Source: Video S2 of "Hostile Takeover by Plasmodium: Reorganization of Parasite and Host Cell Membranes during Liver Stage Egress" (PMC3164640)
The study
The authors use live imaging of cultured human liver-derived HepG2 cells infected with the rodent malaria parasite Plasmodium berghei to follow parasite and host cell membranes and contents in the late liver stage. The parasite develops inside a vacuole within the host cell, enclosed by a parasitophorous vacuole membrane.

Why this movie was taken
It follows a parasite and its host cell late in infection. The host cells express GFP (green). The parasite line, P. berghei-mCherry, carries mCherry in the parasite cytosol (red; it appears orange-yellow in the merged frames). The vacuole membrane and host plasma membrane are not labelled. No drug treatment is described. Single merged panel, confocal line scanning, cells kept at 37°C with CO2; imaging started at 62 hours post infection. The printed clock runs from 0.00 h to 7.82 h over 72 frames; this implies about 6.6 min per frame if evenly spaced, whereas the methods state 10-20 min. Scale bar 10 µm.

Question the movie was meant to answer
How do the parasite and host cell signals change in distribution, shape and motion over this period, if at all?

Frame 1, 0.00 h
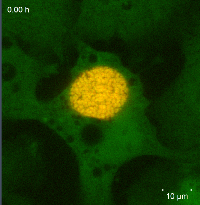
A *P. berghei* liver-stage parasite is near the end of its growth inside a HepG2 cell. In other work, a single invading sporozoite grows within its vacuole into a multinucleate schizont, whose plasma membrane then folds inward around the nuclei to bud off thousands of merozoites. These must later cross the parasitophorous vacuole membrane and leave the host cell. Both membranes are unlabelled here, so their integrity has to be inferred from where the two cytosolic proteins sit. An intact vacuole membrane keeps host GFP out (known from similar infections, PMC4364735). However, the parasite already emits in the GFP channel, more than twice as brightly as the host and in proportion to its mCherry. That is probably bleed-through, autofluorescence or parasite fluorophore, so only a later change would report GFP entry.

At 62 hours post infection, the parasite is about 20 µm across, and its mCherry is broken into fine, densely packed grains separated by thin dark gaps. This suggests that its cytoplasm is already subdivided into forming or formed merozoites, though nuclei and unlabelled organelles could add to the mottling. The parasite keeps a sharp, compact outline with no grains beyond it, consistent with an intact vacuole membrane. The host cell still holds its GFP and remains spread, with tapering extensions between its neighbours; the round GFP-excluding bodies are probably vacuoles or lipid droplets.

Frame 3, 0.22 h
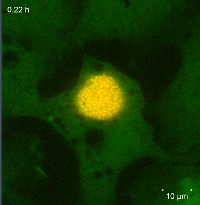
The schizont's profile contracts abruptly, from about 20 to about 17 µm across, with nearly all of the change after 0.11 h, and the GFP-channel signal inside it rises at the same step. At equal mCherry, that signal is unchanged from 0.00 to 0.11 h, then gains about a third of the host's own GFP level by 0.22 h. In similar infections, rapid GFP influx marks rupture of the parasitophorous vacuole membrane (PMC4364735), so this membrane has probably begun to leak here. Fluid loss or merozoite compaction could explain the smaller profile. A focal shift toward the parasite's cap would also shrink it and surround it with a halo, and might alter the balance between channels; host and neighbour outlines change over the same step, so neither volume loss nor leakage is proven.

The mCherry grains stay discrete, and none disperse into the host cytoplasm, so the merozoites are still confined. The host keeps its GFP and its main extensions, but its upper end narrows toward a tip and its flank beside the parasite draws in and smooths, perhaps the first sign of retraction. Nothing indicates that its plasma membrane has ruptured.

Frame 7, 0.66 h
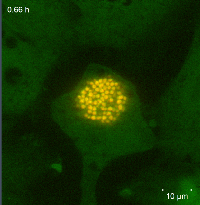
The merozoites are separating from one another while still held together as a cluster. The mCherry-filled bodies, each about 1-1.5 µm across, loosen throughout the parasite by 0.44 h, and clear gaps open between them by 0.55-0.66 h, especially in the half facing the main host cytoplasm. This strengthens the reading of the grains as individual merozoites.

The cluster stays about 16-17 µm across, so its smaller profile has persisted, though a lasting focal shift is still possible. The gaps are not dark in the GFP channel. They stay brighter than the host cytoplasm because blurred merozoite signal fills them, but at equal mCherry the GFP-channel signal remains above its level at 0.00-0.11 h. This supports lasting GFP entry between merozoites through a leaky or broken vacuole membrane. If the membrane has failed, dispersal has yet to follow.

The host cell also draws in its upper tip and pulls away from the neighbour on its left, probably an early loss of adhesion. Its large GFP-excluding body and most of the smaller ones fade, by filling, moving or leaving focus, but the cell retains GFP, so its plasma membrane probably remains intact.

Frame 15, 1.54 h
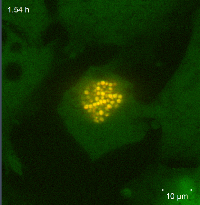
The host cell is losing its hold on the substrate while still keeping its contents. Its long lower process thins from 0.77 h, is a narrow strand by 1.21 h and is reduced to a short point by 1.43 h, while its side corners also draw in. Anchoring adhesions are probably failing, letting cortical tension pull the cell inward. Retained GFP argues against plasma membrane rupture.

The merozoites stay clustered and shift only slowly; a diagonal row is recognisable from 1.21 to 1.54 h, so they are not swimming freely. Their round outline becomes an irregular wedge about 14 µm across, as expected if a taut vacuole membrane no longer shapes them. The gaps between them still carry GFP-channel signal, partly blur from merozoites above and below. Fewer merozoites lie in the plane, but this need not mean loss: none appear in the host cytoplasm, and blurred ones remain along the flank. A contracting host would become taller and raise the cluster, so the plane may now cut nearer its edge; focal drift could add to this.

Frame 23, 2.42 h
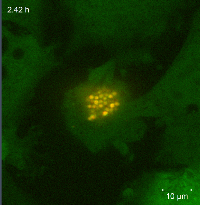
The host cell keeps drawing in while its edge becomes active, so it is still alive and its cytoskeleton still working. Its lower corner pulls back by about 3 µm, yet it extends a small spike beyond the parasite at 2.09 h that becomes a broad, pointed sheet by 2.31-2.42 h, and a rounded lobe appears on its lower side. These are probably actin-driven ruffles and a pressure-driven bleb. None contains merozoites, so they are not merosomes, and a neighbour also has a ruffled edge, so infection need not be the cause. Retained GFP again argues against plasma membrane rupture.

The merozoites reshuffle but remain clustered: the diagonal row is lost by 1.65 h, a new pattern holds through 2.09 h, and another replaces it by 2.31 h. Within most merozoites the two signals stay registered to about 0.1 µm, no worse than before, so few move appreciably during a scan and the rearrangement is slow. The cluster now spans only about 11 µm in this plane, with blurred mCherry around it, so out-of-plane displacement remains as likely as compaction. A faint mCherry speck in the host cytoplasm could be a stray merozoite, but is too weak to establish dispersal.

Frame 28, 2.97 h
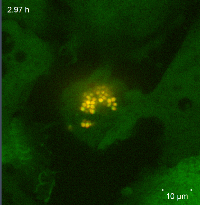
The merozoites are now starting to disperse into the host cytoplasm, which makes failure of the vacuole membrane much more likely. A pair sits apart from the cluster at 2.53 h and two single merozoites lie farther out at 2.64 h. By 2.86-2.97 h a small group and a separate merozoite near the host edge lie several micrometres from the cluster, so the faint speck at 2.42 h was probably a merozoite too. The remaining cluster opens into an arch, with host-level GFP filling its hollow. Positions change every frame and signals are offset within some merozoites, consistent with movement, but cytoplasmic flow or host contraction could drive this as well as parasite motility.

The strays remain within the GFP-filled outline, so they have left the cluster but not visibly the cell, whose plasma membrane still appears to hold.

The lower lobe I assigned to the host may belong to the right-hand neighbour: by 2.75 h a brighter sheet continuous with that cell runs along the host's flank, probably a lamella overlapping it.

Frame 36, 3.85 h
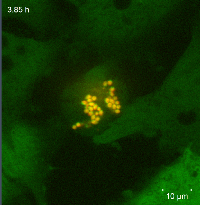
The merozoites continue to spread through the host cytoplasm, now moving as loose groups as well as singly. The arch breaks up by 3.41 h. Its upper part then thins to a blurred glow, while the left group lengthens toward the stray merozoites and a right group gathers, leaving a GFP-filled gap of about 2-3 µm. Single merozoites or pairs reach farther toward the host's upper lobe by 3.74-3.85 h, strengthening the case that no intact vacuole membrane contains them. The clumping may reflect viscous cytoplasm, mutual adhesion or membrane remnants. Groups rearrange between frames and signals remain offset within merozoites, so they are moving, but self-propulsion is unproven.

The host's lower end draws in further and its flanks look fainter, perhaps because it is rounding out of this plane; slow GFP loss cannot be excluded. No merozoites clearly lie outside it. The right-hand neighbour fills its former notch and keeps its lamella against the host, probably spreading into vacated space.

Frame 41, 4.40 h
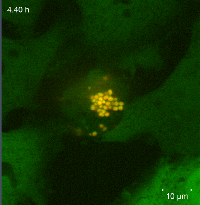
The merozoites regroup, so their dispersal is not a steady one-way spread. The two groups close the GFP-filled gap by 4.07 h and form one cluster about 12 µm wide by 4.18 h, which then changes shape only modestly. Such collective movement fits cytoplasmic flow, host contraction or mutual adhesion better than independent swimming, although membrane remnants or groups shifting through the plane could contribute.

Stray merozoites remain well outside the cluster, near the upper lobe and along the curved lower margin, changing position or focus between frames. The vacuole membrane therefore still appears to have failed, while the host plasma membrane probably still confines them.

The host now has a nearly circular profile, about 22 µm across, consistent with advanced rounding and detachment. Its GFP is dimmer than in the right-hand neighbour, so partial leakage or a less favourable plane remains possible. That neighbour's pointed lamella blunts by 4.18 h, and its edge then follows the host's curve.

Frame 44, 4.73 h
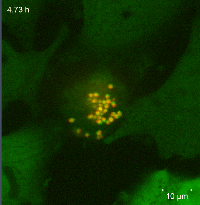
The merozoites disperse again, and they now seem more mobile as individuals. The cluster sends a tail toward the host's lower margin by 4.51 h, breaks into subgroups by 4.62 h, and by 4.73 h is a loose array with host-level gaps between merozoites. Single merozoites and small groups lie along the lower and left margins, but none clearly crosses the host's rounded outline.

Signal offsets, slight in most merozoites at 4.40 h, are pronounced by 4.62-4.73 h and point in different directions in neighbouring merozoites. Misregistration or bulk flow alone would shift them together, so they are probably moving separately during scanning. This weakens my emphasis on collective movement at 4.40 h, though thermal jostling in thinner cytoplasm, rather than motility, could suffice. Loss of residual tethers or cytoskeletal structure might have freed them.

The host stays rounded and dim, so partial GFP leakage remains possible, but no abrupt drop marks rupture. The right-hand neighbour's lamella narrows to a finger along the host's lower edge.

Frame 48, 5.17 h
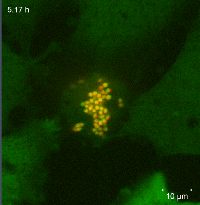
The merozoites gather again, reversing the loose array of 4.73 h and showing that their freedom to move is not steadily increasing. They begin to clump at 4.84 h, pack side by side by 4.95 h, then string out into a column that reaches the lower margin by 5.06 h and spans most of the rounded host, about 20 µm, by 5.17 h. More merozoites now lie in the plane, probably through settling or a focal shift, since division is unlikely once they are formed. Mutual adhesion, cytoplasmic flow or remaining host structures could align them.

Signal offsets are slightly weaker inside the packed cluster than at its edges, so neighbours may restrict movement. A small group near the lower-left margin stays together throughout, which also suggests adhesion or trapping.

The host is dim but still a distinct disc, and its GFP holds near its 4.40 h level, so the earlier loss of signal has stopped rather than continuing as a steady leak. No merozoites clearly lie outside its edge. The right-hand neighbour's finger is lost by 5.06 h, while the lower-left neighbour raises a ruffle beside the host.

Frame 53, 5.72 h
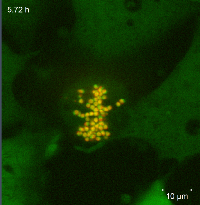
The merozoites hold the column they formed by 5.17 h while its edges keep remodelling, so the rounded host now contains a cohesive but not locked assembly. The column still spans about 19 µm at 5.72 h, with its core packed side by side. A side arm grows out by 5.50 h, gives way to separate short rows by 5.61 h, and another arm and a broader base follow. Signal offsets remain stronger in strays than in the core, again suggesting that neighbours restrict movement. Weak adhesion, or settling along a host surface or remnant, could explain this better than directed swimming.

The lower-left group breaks up by 5.28 h, so its earlier cohesion was temporary rather than firm trapping. A pair on the right flank stays together but changes orientation.

The host remains a faint disc with no further clear GFP drop and no merozoites visibly outside, so its membrane probably still confines them. Outside it, the lower-left neighbour's ruffle subsides and a bulbous process extends from 5.50 h; a thin GFP-positive strip under the host is probably also a neighbour's lamella.

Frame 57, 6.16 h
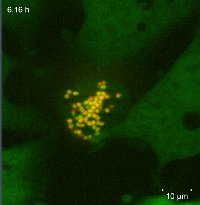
The merozoite column loosens from its base while its upper core stays packed, so cohesion is being lost locally rather than throughout the assembly. A GFP-filled hole opens in the base by 5.94 h. By 6.05 h the lower merozoites are strung in a single-file arc along the host's lower-left margin, and by 6.16 h the tilted core ends in open loops. The arc follows the host's rounded outline, suggesting that an intact plasma membrane still confines the merozoites and perhaps that they line its inner face. Chains that form and break within minutes fit weak adhesion stirred by thermal or cytoplasmic motion. One merozoite at the left edge has almost fully separated signals at 6.16 h, so it moved about a body width during scanning, while core merozoites remain nearly aligned.

The host stays a faint disc without a clear further GFP drop. The lower-left neighbour's process is gone by 5.94 h. The right-hand neighbour's lamella broadens beneath the host, then fades by 6.16 h, so the earlier thin strip was probably its edge.

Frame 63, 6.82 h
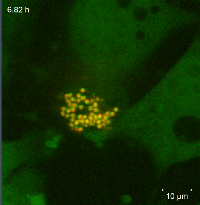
The merozoites break down their long column and reassemble as a broad sheet, then a loose ring, so cohesion keeps re-forming rather than being lost for good. The loop in the base persists at 6.27 h, then fills by 6.38 h as the core packs down toward the host's lower side. A left arm thickens through 6.60 h, and by 6.82 h a packed lower band and looser upper chains surround a GFP-level hollow. The assembly now spans about 20 µm across but only 14 µm in the other direction. Strays show strong signal offsets at 6.27-6.38 h while packed merozoites stay nearly aligned, again fitting crowding that limits motion. Weak adhesion with cytoplasmic stirring would suffice; focal shifts may also change which merozoites are sampled.

The host's outline is becoming harder to trace as a bright neighbour spreads toward its upper side, but its own GFP has not dropped further, so continuing leakage is not supported, and no clear merozoite escapes. The right-hand neighbour's lamella broadens again beneath it through 6.71 h, then narrows, while the cluster's lower edge retreats about 2-3 µm, perhaps as the host draws in or is displaced.

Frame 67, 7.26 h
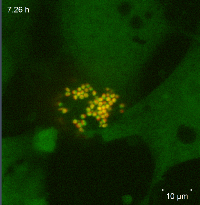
The merozoites pass from one connected network into separate groups, but they still appear to be held inside the rounded host. The ring opens into a two-holed mesh by 6.93 h, packs into two lobes by 7.04 h, and re-forms a loop by 7.15 h. By 7.26 h this has split into a large packed cluster, an upper cluster, a small lower group and scattered strays, separated by gaps of up to about 5 µm. The groups still span about 22 µm, matching the host's earlier profile, so this is more likely rearrangement within its plasma membrane than escape. Linking chains in another plane could make the separation look more complete.

Merozoites at the lower margin return to about their former position, which weakens my suggestion at 6.82 h that the host had drawn in there.

Host GFP stays faint, without a clear further drop. The lower-left neighbour repeatedly reshapes bright, merozoite-free protrusions, probably ruffles or blebs, reaching about 8 µm, while the right-hand neighbour's lamella broadens again beneath the host.

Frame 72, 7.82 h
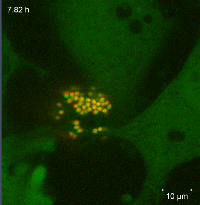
The merozoites partly regather, so the separation at 7.26 h was temporary. The upper group joins the large cluster by 7.49 h, and by 7.82 h they form a packed band about 16 µm long. Lower groups remain 3-5 µm away; the right one gathers about seven merozoites by 7.71 h, then thins to a short row, perhaps as some leave the plane. Signal offsets persist, now as large in the packed band as at its edges. Transient adhesion with cytoplasmic stirring still fits; motility is unproven.

All groups lie within a rounded area about 19 µm across, suggesting continued confinement by the host plasma membrane. This area has shifted: its right limit has drawn back about 4 µm since 7.26 h, and its leftmost merozoites lie 1-2 µm beyond the host's earlier edge. Displacement of the whole host, perhaps by the neighbour spreading over its upper side, is likelier than escape, but that neighbour also hides the boundary. Merozoites keep their mCherry, so their own membranes appear intact. Other neighbours remain active: one lower-left protrusion flattens while another reshapes, and the right-hand neighbour's lamella fades beneath the host. The movie ends with vacuole failure, merozoite mixing and host rounding supported, but neither cell exit nor merosome budding visible.

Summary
A *P. berghei* schizont divides into merozoites inside its vacuole, and these must cross the parasitophorous vacuole membrane before leaving the hepatocyte. At 0.00 h the granular mCherry fills a compact parasite about 20 µm across, in a spread, GFP-filled host. By 0.22 h the parasite's profile shrinks and its GFP-channel signal steps up relative to mCherry; GFP influx marks vacuole membrane rupture in similar infections (PMC4364735), so this membrane probably begins to fail then, although refocusing could contribute. Distinct merozoites separate by 0.44-0.66 h. The host withdraws its processes from about 0.2-0.7 h, probably as adhesions fail, and is nearly circular by 4.40 h. The first clear stray merozoites appear at 2.53-2.97 h, well after the first sign of leakage. The merozoites then keep rearranging: clustered at 4.40 h, loose at 4.73 h, a column at 5.17-5.72 h, a mesh at 6.93 h, and a band with separate groups at 7.82 h. They retain mCherry, which suggests intact merozoite membranes. Host GFP falls to about half its early height above the surroundings by about 4.3 h, then holds. The merozoites still occupy a rounded area at the end, so the host plasma membrane probably confines them, with neither cell exit nor merosome budding visible.

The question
The movie answers the question partly. The mCherry signal clearly changes from a compact granular body (0.00 h) to separate merozoites (0.66 h), then to merozoites scattered through the host (2.97, 3.85 h), which repeatedly disperse and regroup (4.40-7.82 h). The merozoites become mobile: they rearrange between frames, and the offset between their two signals rises from about 0.1 µm before 3 h to about 0.25 µm from 4.62 h, in poorly matched directions. Self-propulsion is unproven. The host changes from spread (0.00 h) to retracting (1.43-2.42 h) to rounded (4.40 h), while its GFP dims and then levels off. Vacuole membrane failure is inferred, because the membrane is unlabelled; 0.11-0.22 h is the likeliest start. A single plane cannot separate GFP loss from rounding or focal shift, nor prove that the plasma membrane stays intact.

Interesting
First, the merozoites give signal in both channels, and the two separate when they move (6.16, 7.82 h). The parasite already shows this at 0.00 h, more than twice as bright as host GFP and scaling with mCherry, so uptake of host GFP after rupture is not needed; spectral bleed-through, autofluorescence or a parasite fluorophore is likelier. I am sure of the dual signal and unsure of its source. Infecting GFP-negative hosts, with spectral controls, would test this.

Second, the merozoites stay clustered for about two hours after GFP seems to enter the vacuole (0.22 to 2.53 h). Membrane remnants, adhesion or a still-structured host cytoplasm could hold them. I have moderate confidence in the delay, since the early step could partly be refocusing. Labelling the vacuole membrane alongside host GFP would test it.

Third, host GFP dims without an abrupt drop and then plateaus (0.7-4.3 h, then steady), while the right-hand neighbour does not dim. The host in the same study's movie of a labelled vacuole membrane also dims after that membrane breaks down. Dilution into the former vacuole, reduced synthesis, proteolysis, limited leakage or rounding could explain it; the plateau argues against a steady leak. I am confident of the dimming, not its cause. Z-stacks, a membrane-impermeant dye and a photoconvertible cytosolic protein would separate these.

